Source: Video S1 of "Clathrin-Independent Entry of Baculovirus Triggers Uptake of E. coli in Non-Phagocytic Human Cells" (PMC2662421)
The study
The authors ask how baculovirus (Autographa californica multiple nucleopolyhedrovirus), an insect virus of interest as a gene therapy vector, is taken up by human cell lines. They use microscopy, inhibitors, mutant proteins and siRNA to test different uptake routes.

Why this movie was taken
It is part of the basic description of virus binding and entry in live cells. Human embryonic kidney 293 cells were given fluorescent virus (p24mCherry, a capsid protein fused to mCherry; MOI 400) and filmed by live confocal microscopy at 37°C. Single panel: the grey image is differential contrast (DIC), showing the cells; red is the virus. No drug treatment or transfection is mentioned. A clock is printed at lower right, reading 0 min in the first frame and 360s in the last; the caption says selected time frames, 0–400 s. In a related figure, time zero is 5 min after virus addition; whether this applies here is not stated. No scale is given.

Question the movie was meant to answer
Where are the virus particles relative to the cells over these minutes, how do they move, and what does the cell surface look like meanwhile?

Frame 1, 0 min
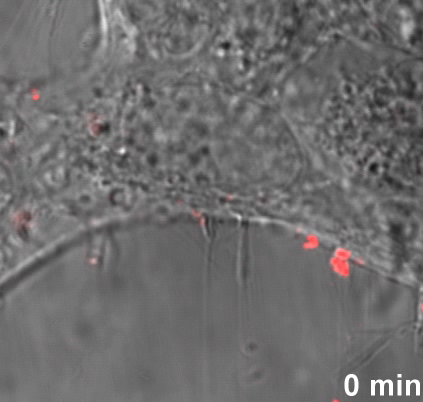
HEK293 cells, a human epithelial-like line, are meeting an insect virus whose rod-shaped capsids carry p24mCherry. In other work, the baculovirus envelope protein gp64 mediates attachment, with heparan sulfate proteoglycans among the proposed partners. Virions are then taken into endosomes, where acid triggers gp64 to fuse the membranes and release the capsid. Which uptake route human cells use is the open question: small coated pits, or larger, actin-driven membrane folding that can engulf bulky cargo.

Virus has already reached the cells. The strongest p24mCherry signal sits against the free margin of the cell group, in two clumps far too large to be single capsids roughly 0.3 µm long, so they are probably aggregates, plausible at MOI 400. Smaller spots lie along the same margin, at the base of a thin process and beside another. These processes, extending into the cell-free gap, could be filopodia or retraction fibres; a still cannot tell which. The margin itself is a smooth arc, without obvious ruffles.

Fainter spots overlie the cell bodies. Because the label marks capsids, not their enclosing membrane, these could be internalised or lying on the surface above or below. The movie can test whether margin-bound virus stays, slides or moves inward, and whether the membrane responds.

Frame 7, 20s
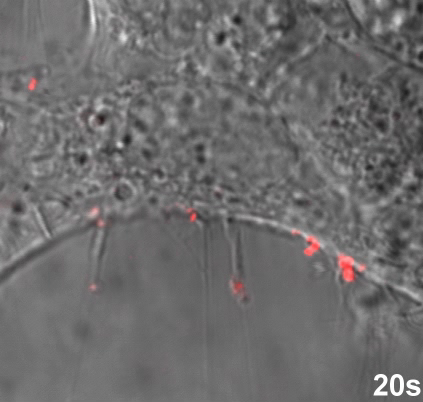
The cells are now carrying virus inward along their thin processes. On the process nearest the middle of the margin, a body lying far out at 0 min travels steadily toward the cell, slowing as it approaches, and p24mCherry signal appears on it along the way, perhaps as it enters the confocal plane. On the process to its left, one spot reaches the base while another body follows from further out. Thin fibres still extend beyond the travelling bodies, which favours sliding along or within them over simple shortening of the whole process. Other viruses "surf" filopodia and retraction fibres this way, carried by actin retrograde flow and myosin. That is probable here, but actin is not labelled.

The two large clumps change shape slightly yet stay at the margin, so they are bound but not visibly engulfed. Beside the larger one, blurred, fold-like membrane replaces a branched process. It could be early ruffling or a process sweeping through focus.

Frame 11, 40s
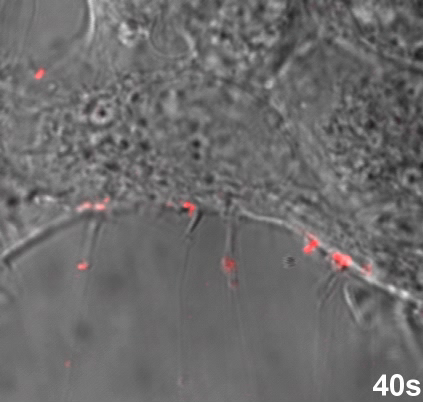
The processes keep delivering virus, but their cargo now advances slowly. On the middle process, two bodies move inward together, the p24mCherry-bearing one leading. On the left process, the spot also nears the cell and another appears far behind it, so one process can carry several loads in succession. The margin itself draws back slightly, so only part of this displacement is travel relative to the cell. Steady inward transport fits actin retrograde flow better than diffusion, though motor pulling remains possible.

At the left base, spots from the process end now lie along the cell edge, suggesting transfer onto the cell body; uptake is not resolved. The larger clump sits closer against the margin without visible engulfment.

The surface is active too: a neighbouring process kinks at its base, and membrane beside the clump forms looped, process-like outlines, so ruffling remains uncertain. A round vacuole near the margin fades, through collapse or simply leaving focus, with no clear p24mCherry inside.

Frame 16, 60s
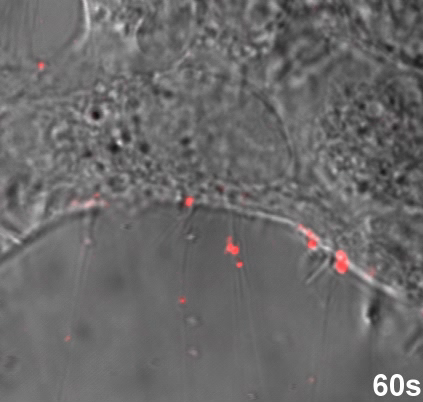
Several processes now haul virus at once, and at clearly different speeds. The process attached at the central margin spot brings in a body from far out, p24mCherry-positive by 60s, several times faster than the paired load on its neighbour. That pair only creeps inward, and because the margin itself is drawing back, a good part of its displacement is retraction of the cell edge rather than travel along the process. Unequal speeds on adjacent processes argue against stage drift and suggest local control, probably differing actin flow or motor engagement.

On the left process, the leading body loses its p24mCherry signal yet keeps advancing. Focus shift is likelier than capsid loss. It could also explain the fainter signal at that process's base.

At the margin, the smaller clump spreads along the edge and the larger becomes an upright, two-lobed cluster, so bound virus is rearranging without visible engulfment. Faint spots lie just cell-side of the margin, but may be on the surface. The looped membrane beside the larger clump condenses into a short, thick stub, favouring a folding process over a sustained ruffle.

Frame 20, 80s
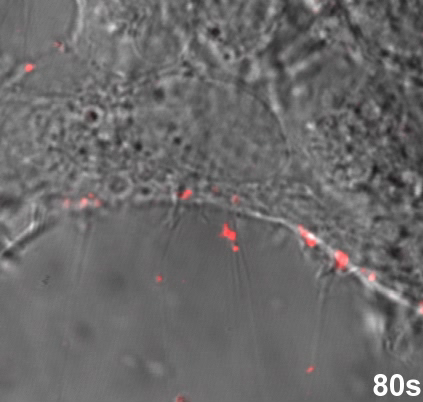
The processes are still hauling virus inward, but the neighbouring speeds now converge. The single load on the central process slows, so it and the middle pair each gain a similar distance on the cell. The central process also swings sideways, carrying its cargo with it, and its base frays into bent fibres. Transport and whole-process movement therefore add together here, probably through actin flow plus flexing or retraction. A third load, on the process below the larger clump, sharpens far out and advances only slightly.

At the margin, both clumps flatten: the outward lobe of the larger rounds in and the smaller lies along the edge. The short processes between them curl back toward the membrane. This could be closer contact or early folding around virus, but no enclosing membrane is resolved.

A fold also sharpens on the left margin without visible virus, so such activity need not be virus-triggered. A round vacuole is clear again near the margin, without p24mCherry, favouring focus change over the collapse suggested earlier.

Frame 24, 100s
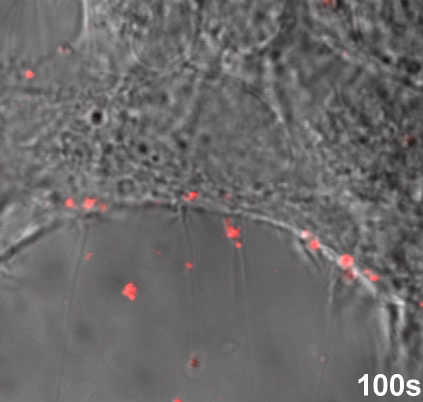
The processes stay the organised supply route, while a newcomer shows what unattached virus looks like. A large p24mCherry clump comes into focus in the gap, off any visible process, and jumps about in uneven steps, as expected of an aggregate drifting in the medium. Loads on processes instead keep to their tracks. On the central process a second body closes in from far out, quickly then slowly. The leading load is carried sideways as the process swings back and straightens, yet it also gains on the cell, covering about a fifth of its remaining distance while the margin hardly moves. Swinging therefore does not interrupt transport. The middle pair creeps on. Fading of p24mCherry in two far-out bodies that remain visible in DIC again suggests focus change.

The larger clump re-extends outward into two lobes, then its outer lobe dims; the smaller separates into two spots. The flattening at 80s was therefore transient, not progressive engulfment. Beside the larger clump, membrane flares into a flap and the farther loops open into long upright folds. That is active folding, possibly ruffling, but it encloses no resolved virus.

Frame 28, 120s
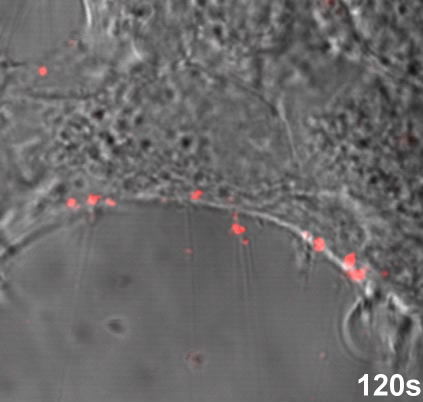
The cell is now putting out a broad, ruffle-like sheet beside the larger clump. The small flap seen at 100s swells into a wide, curved loop of membrane that bows into the gap within seconds. This is the strongest evidence so far for active ruffling, probably driven by actin, although a bleb cannot be excluded. Virus sits next to the loop without being visibly enclosed.

The clump's dimmed outer lobe regains p24mCherry signal and settles along the margin, so the dimming probably reflected focus rather than capsid loss. Just beyond it, virus at the margin shifts to the cell side and fades, consistent with uptake or with surface movement out of focus.

On the central process the leading load advances steadily while the trailing one barely gains, so delivery is not a uniform conveyor. The middle group creeps inward. The unattached clump drops out of the fluorescence; a body jumping about nearby in DIC may be the same one, still drifting.

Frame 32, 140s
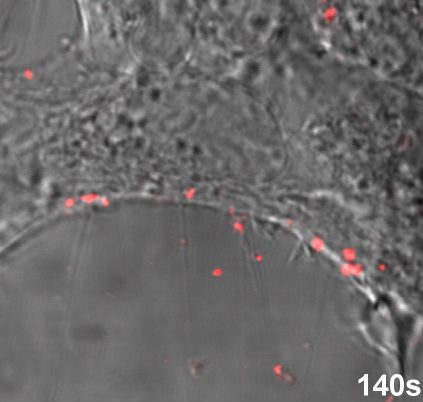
The cell is taking its broad membrane loop back: the arc beside the larger clump is sharp at first, then narrows and buckles into a small, creased outline within about 20 s. Extension and collapse this fast suit an actin-driven ruffle, though a retracting bleb can also crumple. No virus is seen trapped as it folds, so this shows surface activity rather than uptake. Nearby, short processes splay into spikes along the margin.

The larger clump's inner lobe rounds and separates on the cell side of the margin. The spot just beyond it, which had faded, sharpens there, so that fading was probably focus; uptake remains unproven. Near the smaller clump, a spot slides along the margin and slightly cellward, leaving its neighbour behind.

Transport is not strictly inward. The middle process's leading spot reaches the margin while the trailing one moves steadily outward, perhaps through slippage or transfer to the adjacent fibre. The central process's nearer load still creeps in; its far one stalls. Virus appearing abruptly in the gap is probably drifting.

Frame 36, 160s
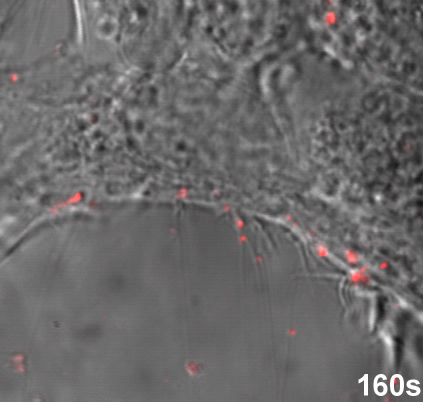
The cell replaces its collapsed membrane loop with finger-like projections. The crease beside the larger clump first breaks down into an upright, thick-edged stub. Then a straight process and several curved ones appear at the clump's base, consistent with actin being reorganised from sheet to bundles, though some may only have come into focus. A second, hook-shaped fold develops over the cell body without visible virus. It could be a dorsal ruffle, and again need not be virus-triggered.

Virus is still being sorted rather than visibly swallowed. A small spot separates from the smaller clump, moves cellward along the edge and fades; uptake and leaving focus both fit. At the base of the left process, margin spots that had been separate run together into one long streak, now behind a thickened margin. The smaller clump itself stays compact.

On the middle process, the load nearest the base splits, one part slipping outward, while the more distant load that moved outward earlier stalls. The central process's nearer load gains slightly, and the third load, on the process below the larger clump, now advances steadily inward.

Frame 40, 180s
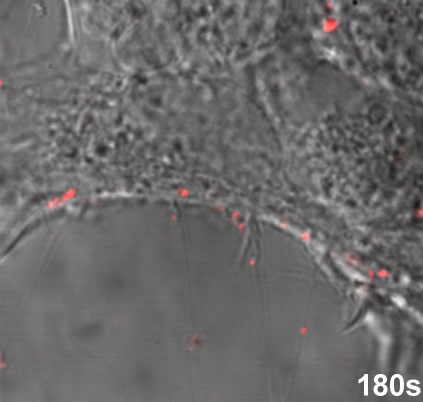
The cell is rearranging membrane around the larger virus clump while its capsid signal fades. Both lobes dim progressively, as does the smaller clump beside them. That body is briefly still visible in DIC after losing p24mCherry, so it has probably shifted in height. The small spot it shed shines again at the margin, so its earlier fading was probably focus rather than uptake. A thick, double-edged ridge sharpens alongside, and a neighbouring spot on the cell side stays bright, arguing against bleaching or a general focus change. Local folding could be lifting or covering virus, and early engulfment is possible, but no closed compartment is resolved.

The upright stub softens and merges with the fold below it, while the straight process disappears and a pointed, hooked projection forms. The fold over the cell body also straightens without visible virus, so remodelling continues away from bound particles.

On the central process, the far load resumes steady inward travel and the nearer one gains slightly. The middle process's two nearest loads also move cellward. Its farther load stays stalled, and the third load swings sideways without getting closer. Pauses are therefore reversible, suggesting intermittent engagement with the transport machinery.

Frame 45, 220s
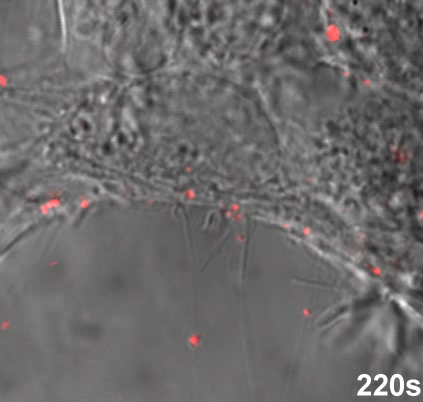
The processes keep delivering virus, but inward travel is reversible. On the middle process, the two nearest loads come together at the margin, and the farther one, stalled until now, closes in steadily as the frayed process splays into separate fibres. The central process's nearer load, which has crept in at a steady pace, ends its trip beside the margin as the process base curls into a short loop. The stalled load farthest out creeps inward, then abruptly slips back outward to about its starting distance. The third load rides its process sideways and back, yet still gains on the cell. That combination fits actin retrograde flow with intermittent grip, plus flexing of the whole process.

Beside the larger clump, the hooked projection thickens into paired rods, then opens into a fan of folds and fingers, so actin remodelling probably continues there. The clump's two lobes have not returned and only a compact spot persists nearby, so engulfment remains possible but unproven.

The streak at the left process's base splits: its inner end dims cellward while the outer stays bright as a ridge sharpens behind the margin. A spot also appears over the cell body behind the margin, but sharper vacuoles indicate a changing focal plane, so it may not be newly internalised.

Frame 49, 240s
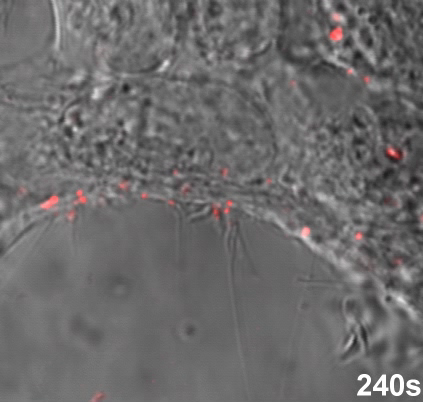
The middle process almost completes another delivery: its last load moves steadily in, then fades just short of the group at the process base, while the splayed fibres gather into a narrow bundle. A neighbouring looped process folds down against the membrane, so the cell may be drawing attached virus in by bending or retracting processes as well as by transport along them.

The farthest load and the third load both lose p24mCherry signal early, yet their bodies remain visible in DIC and edge only slightly cellward. Several faint spots meanwhile emerge behind the margin, one bright spot there blurs and dims, and a clump over a cell body sharpens. Such opposite changes fit a shifting focal plane better than capsid loss or a burst of uptake, although some of these spots could be internalised.

Beside the former larger clump, the fan narrows to a wedge, then breaks into crossed, finger-like folds within seconds, consistent with continuing actin turnover. The compact spot nearby fades, but no enclosed virus is resolved.

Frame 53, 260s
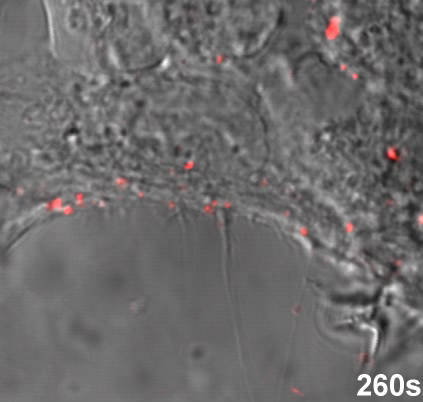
The cell throws up another broad ruffle beside the former larger clump. The crossed fingers first merge into a thick hook, which within seconds widens into a heavy ridge ringed by a rounded outline, while the nearby horizontal processes shorten or are absorbed. This repeat of the earlier loop favours cyclic actin-driven ruffling over a single bleb. Faint p24mCherry appears at the ridge's outer end, but the membrane is not seen closing around it.

Behind the margin, one virus spot runs along the cell edge and slightly deeper in three nearly equal steps, then nearly stops, while neighbours shift only with the cell. That directed run is the best hint so far of internalised virus, probably motor-driven in an endosome. The spot also brightens as it runs, so its height changes too, and surface transport remains possible.

At the left process base, another spot joins the margin clump. The group at the middle process's base spreads along the edge as that process's fibres bundle together. The third load regains p24mCherry signal, supporting focus change at 240s, but gains nothing on the cell.

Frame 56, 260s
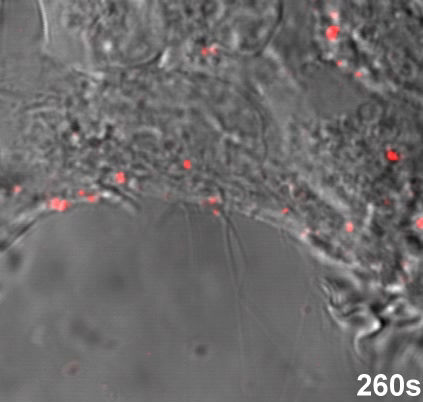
The cell is folding its second ruffle back down, much as it did the first. The rounded outline beside the former larger clump sharpens, then its rim creases into narrow pleats while the heavy ridge bends into a V, a cycle typical of unstable, actin-driven ruffles. Virus at the ridge's outer end is lost at once and another spot among the folds is only fleeting, so trapping is not shown.

On the middle process, the faint load left just outside the margin brightens and creeps up to the group at the base, slowing, as the bundled fibres splay apart again. The third load swings sideways early and then stalls.

On the near margin, one bound spot pales and breaks up as the adjacent edge thickens, while its cell-side neighbour stays bright; local engulfment or a height change could explain this. At the border with the cell behind, another spot separates into two that move off the boundary over that cell, possibly internalised. The brightest spots behind the left and middle margin hardly move, so directed transport is not general.

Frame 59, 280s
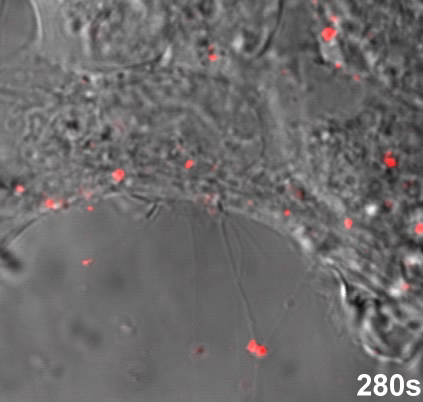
The cell's processes have now taken hold of a much bigger cargo. A bright, two-lobed p24mCherry clump appears far out in the gap, advances quickly toward the cell, then swings sideways and slips slightly back. The middle process and the one carrying the third load converge on it, and the middle process bends toward it, as if one aggregate bridges both under tension. It was probably captured from the medium or hauled in along fibres; its sudden arrival leaves both open. The third load swings sideways with its process, without clearly gaining on the cell. A second bright spot changes position abruptly off any visible process, so it is probably drifting.

Beside the former larger clump, the V-shaped ridge gives way to a new rounded lobe with curved folds inside, consistent with renewed ruffling, perhaps an early macropinocytic pocket. Faint virus touches its rim, but no closed compartment is visible.

The group at the middle process's base fades while spots behind the margin hold position, so uptake or a height change remains possible.

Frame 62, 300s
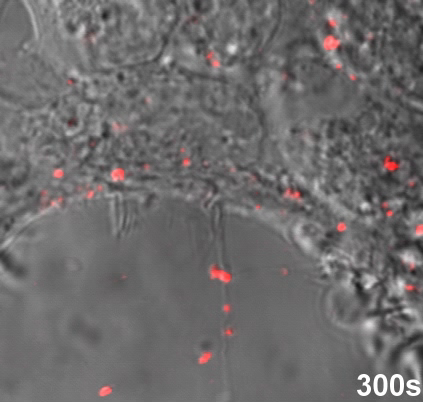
The middle process is now reeling in its large two-lobed cargo. The aggregate travels quickly at first, then slows, covering about half the remaining distance while the margin barely moves. Cell-side fibres thicken into a doubled strand as the process swings upright, yet a fibre still extends beyond the clump, so sliding and process folding or shortening probably combine. Smaller p24mCherry loads follow behind. The side fibre stays attached and swings nearly horizontal as the third load is swept along, supporting the bridging proposed earlier. In contrast, other virus in the gap jumps about as if drifting.

The lobe beside the former larger clump crumples, and a smoother dome swells next to it. This weakens the earlier idea of a forming macropinocytic pocket; the dome could be a new ruffle or a bleb, with no clear virus inside.

Along the near margin, several parallel, finger-like processes appear. Behind it, one spot creeps, then apparently jumps deeper, perhaps as internalised cargo, though its identity across the jump is uncertain.

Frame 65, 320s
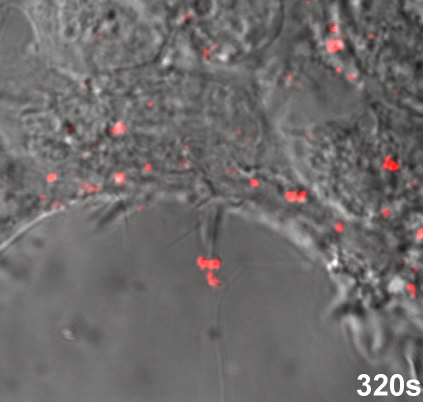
The middle process still hauls its large aggregate cellward, but now slowly. The trailing p24mCherry loads catch up much faster; their signal fades briefly beside a looped outline just behind the aggregate, then returns there as a packed group. Leading cargo probably limits the pace, as if followers queue on one fibre. Cell-side strands thicken and splay while the outer fibre bends into the side fibre, consistent with the proposed bridge being under tension. The third load loses p24mCherry but stays faintly visible in DIC, sliding cellward along the side fibre and slowing.

Beside the former larger clump, the smooth dome tightens, then collapses into creased folds and fingers. Swelling and collapse this quick fit another ruffle or a bleb; no virus is seen trapped, and one spot nearby is only fleeting. On the near margin, the parallel fingers swing sideways, so these processes are mobile.

Behind the margin, several spots brighten almost in place, which suggests a height or focus change rather than new uptake.

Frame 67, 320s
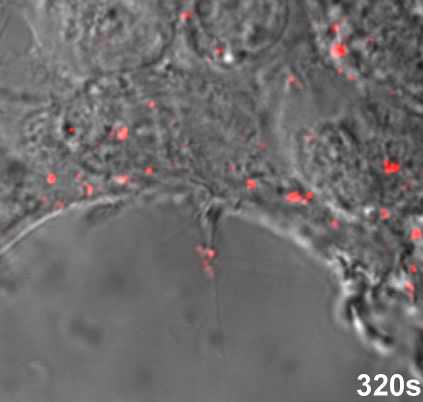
The middle process keeps drawing its large aggregate toward the cell in short, steady gains while the margin barely moves, and the trailing p24mCherry group closes slightly on it. The outer fibre, bent toward the side fibre before, now runs straight to the cargo, and the side fibre is hardly visible. Probably the bridge has let go and its tension relaxed, though the side fibre may only have left focus. The whole cargo dims late while still clearly outside the cell, so fading alone cannot be read as uptake; a height change is likelier.

Beside the former larger clump, the cell rebuilds its crumpled membrane: separate folds join into a curved loop, then a rounded rim with a thick, rod-like ridge. This recurrence supports cyclic actin-driven ruffling, again without visible trapped virus. On the near margin, the parallel fingers flatten and blur.

Behind the margin, one clump loosens into three parts, so bound or internalised aggregates can rearrange. A large clump appearing briefly in the gap is probably drifting.

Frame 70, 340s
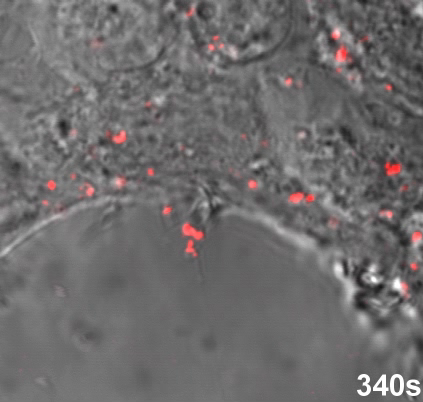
The cell keeps drawing its large aggregate in along the process. The aggregate makes steady, nearly equal gains while the margin barely moves, and its p24mCherry followers mostly keep pace. The cell-side strands compact into crossed folds, so part of the approach probably comes from the process base folding up. The sharp part of the fibre beyond the cargo gets shorter in steps, but a fainter line still continues outward past it, so the outer fibre is probably leaving focus rather than retracting. Actin flow along a largely intact process would explain this. The cargo's p24mCherry signal returns strongly while it is still outside the cell, supporting a height change over capsid loss at 320s.

Beside the process base, a rounded membrane loop rises briefly, then gives way to folds. A virus spot appears abruptly near its former position, perhaps captured from the medium or brought into focus, with no engulfment seen.

Beside the former larger clump, the rod-like ridge and rim collapse into a compact, pleated mass with a small ring-like outline. It could be a forming vacuole, but it contains no visible virus.

Behind the margin most spots hold position. Over the cell behind, one spot resolves into three, which suggests a loosening aggregate or a focus change.

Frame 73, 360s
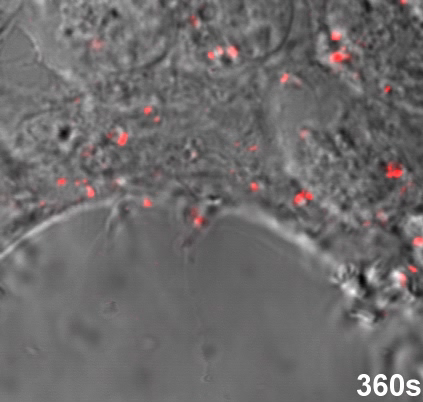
The processes have brought the large aggregate almost to the cell edge by now. It makes small, fairly steady gains against a nearly still margin as the strands at its base gather closer. Its followers lose p24mCherry but remain as a faint DIC body behind it, so they have probably shifted in height. A long fibre is again clearly visible beyond the cargo, reaching far into the gap, so the process has kept much of its length while cargo moved in. Actin-driven transport fits this well.

The spot near the process base jumps outward and is lost; another then appears on the margin, which favours drifting virus over capture. Farther left, fine processes gather into a curved bundle.

Beside the former larger clump, the ring-like outline opens into spikes and folds, weakening the vacuole idea. Ruffling and virus transport therefore run side by side, but no engulfment is resolved. Spots behind the margin mostly stay put, so how many are internalised remains unknown.

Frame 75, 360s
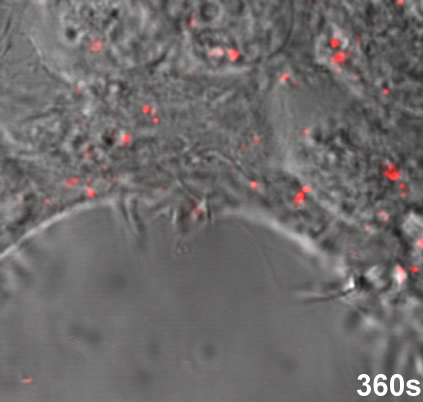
The cell turns its creased ruffle into fingers within this short step. Beside the former larger clump, spikes and folds give way to a fan of straight, parallel processes, which then thins to mainly one, consistent with fast actin turnover between sheet and bundles. A p24mCherry spot shines at the fan's base, then is lost, leaving only faint signal slightly cellward. Uptake, surface movement and height change all fit.

The large aggregate reaches the margin and dims as upright folds sharpen on both sides of it. This could be early engulfment, but the folds do not visibly close, and a bent process base could look the same. A small body behind it still moves inward, while the long outer fibre is lost from view.

The earlier margin spot near the left process vanishes, again favouring drifting virus. Just behind that margin, a small group slides steadily along the edge toward a stationary neighbour, so it may be moving independently, inside or on the surface. Delivery and membrane remodelling are clear; the entry step remains unresolved.

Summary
HEK293 cells collect p24mCherry-labelled baculovirus along thin processes while their surface remodels nearby. At 0 min, large clumps, probably aggregates, already sit on a fairly smooth margin, which draws back somewhat over the first 80s. From 20s, loads travel inward along processes at unequal speeds, with pauses and slips outward (140–220s); these processes also swing and bend. Actin retrograde flow with intermittent grip would explain this, but actin is unlabelled. From 120s, membrane at one end of the margin cycles between broad loops, folds and fingers, consistent with repeated ruffling, though the smooth domes could be blebs. The largest clump there lost its signal around 180s without visible enclosure. From 280s, a process draws in a large aggregate, which reaches the margin by 360s and dims between upright folds. Clear p24mCherry spots over the cell bodies rise from about one at 0 min to about 25 at the end, mostly after 200s. Uptake probably contributes, but virus settling on the surface and a shifting focal plane could do the same.

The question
The movie answers it partly. It clearly shows where virus is: on processes, at the margin, over cell bodies and adrift in the gap (100s, 220s, 300s). It also shows three kinds of movement: mostly inward travel along processes, fast or slow (20–80s, 300–360s), irregular jumps off them (100s) and, at 240–260s, one short run behind the margin. The surface is active, with ruffle-like folds at 120s, 260s and 300–360s. It does not show whether that activity serves entry, because no closing membrane was resolved around virus and capsid label cannot separate surface from internal particles. Nor can it show that virus triggers ruffling, without a virus-free control.

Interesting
1. Loads stall, slip outward and resume (140–220s). This could mean intermittent coupling of virus receptors to actin flow or myosin. The reversals are fairly certain, the mechanism is not. In HeLa cells, blebbistatin halted papillomavirus travel along such protrusions almost at once (PMC2518865). Track baculovirus with labelled actin, then add blebbistatin or a low dose of cytochalasin D.

2. Fast followers caught up with the large aggregate and packed behind it (300–320s), as if bulky cargo limits traffic on a process. Single papillomavirus particles on one protrusion moved at one shared speed (PMC2518865), so unequal speeds may reflect cargo size or several fibres. The catching up is fairly sure; a queue on one fibre is a guess. Compare speeds of single virions and size-sorted aggregates, using a membrane label to tell one fibre from several.

3. Ruffle-like activity recurred mainly at one end of the margin, where the largest clump had been bound, yet folds also formed away from visible virus. Virus might stimulate ruffling locally, or that site may already be active. Confidence is low. Film before and after virus addition with an actin reporter and a fluid-phase dextran, comparing virus-free medium and gp64-deficient virus.

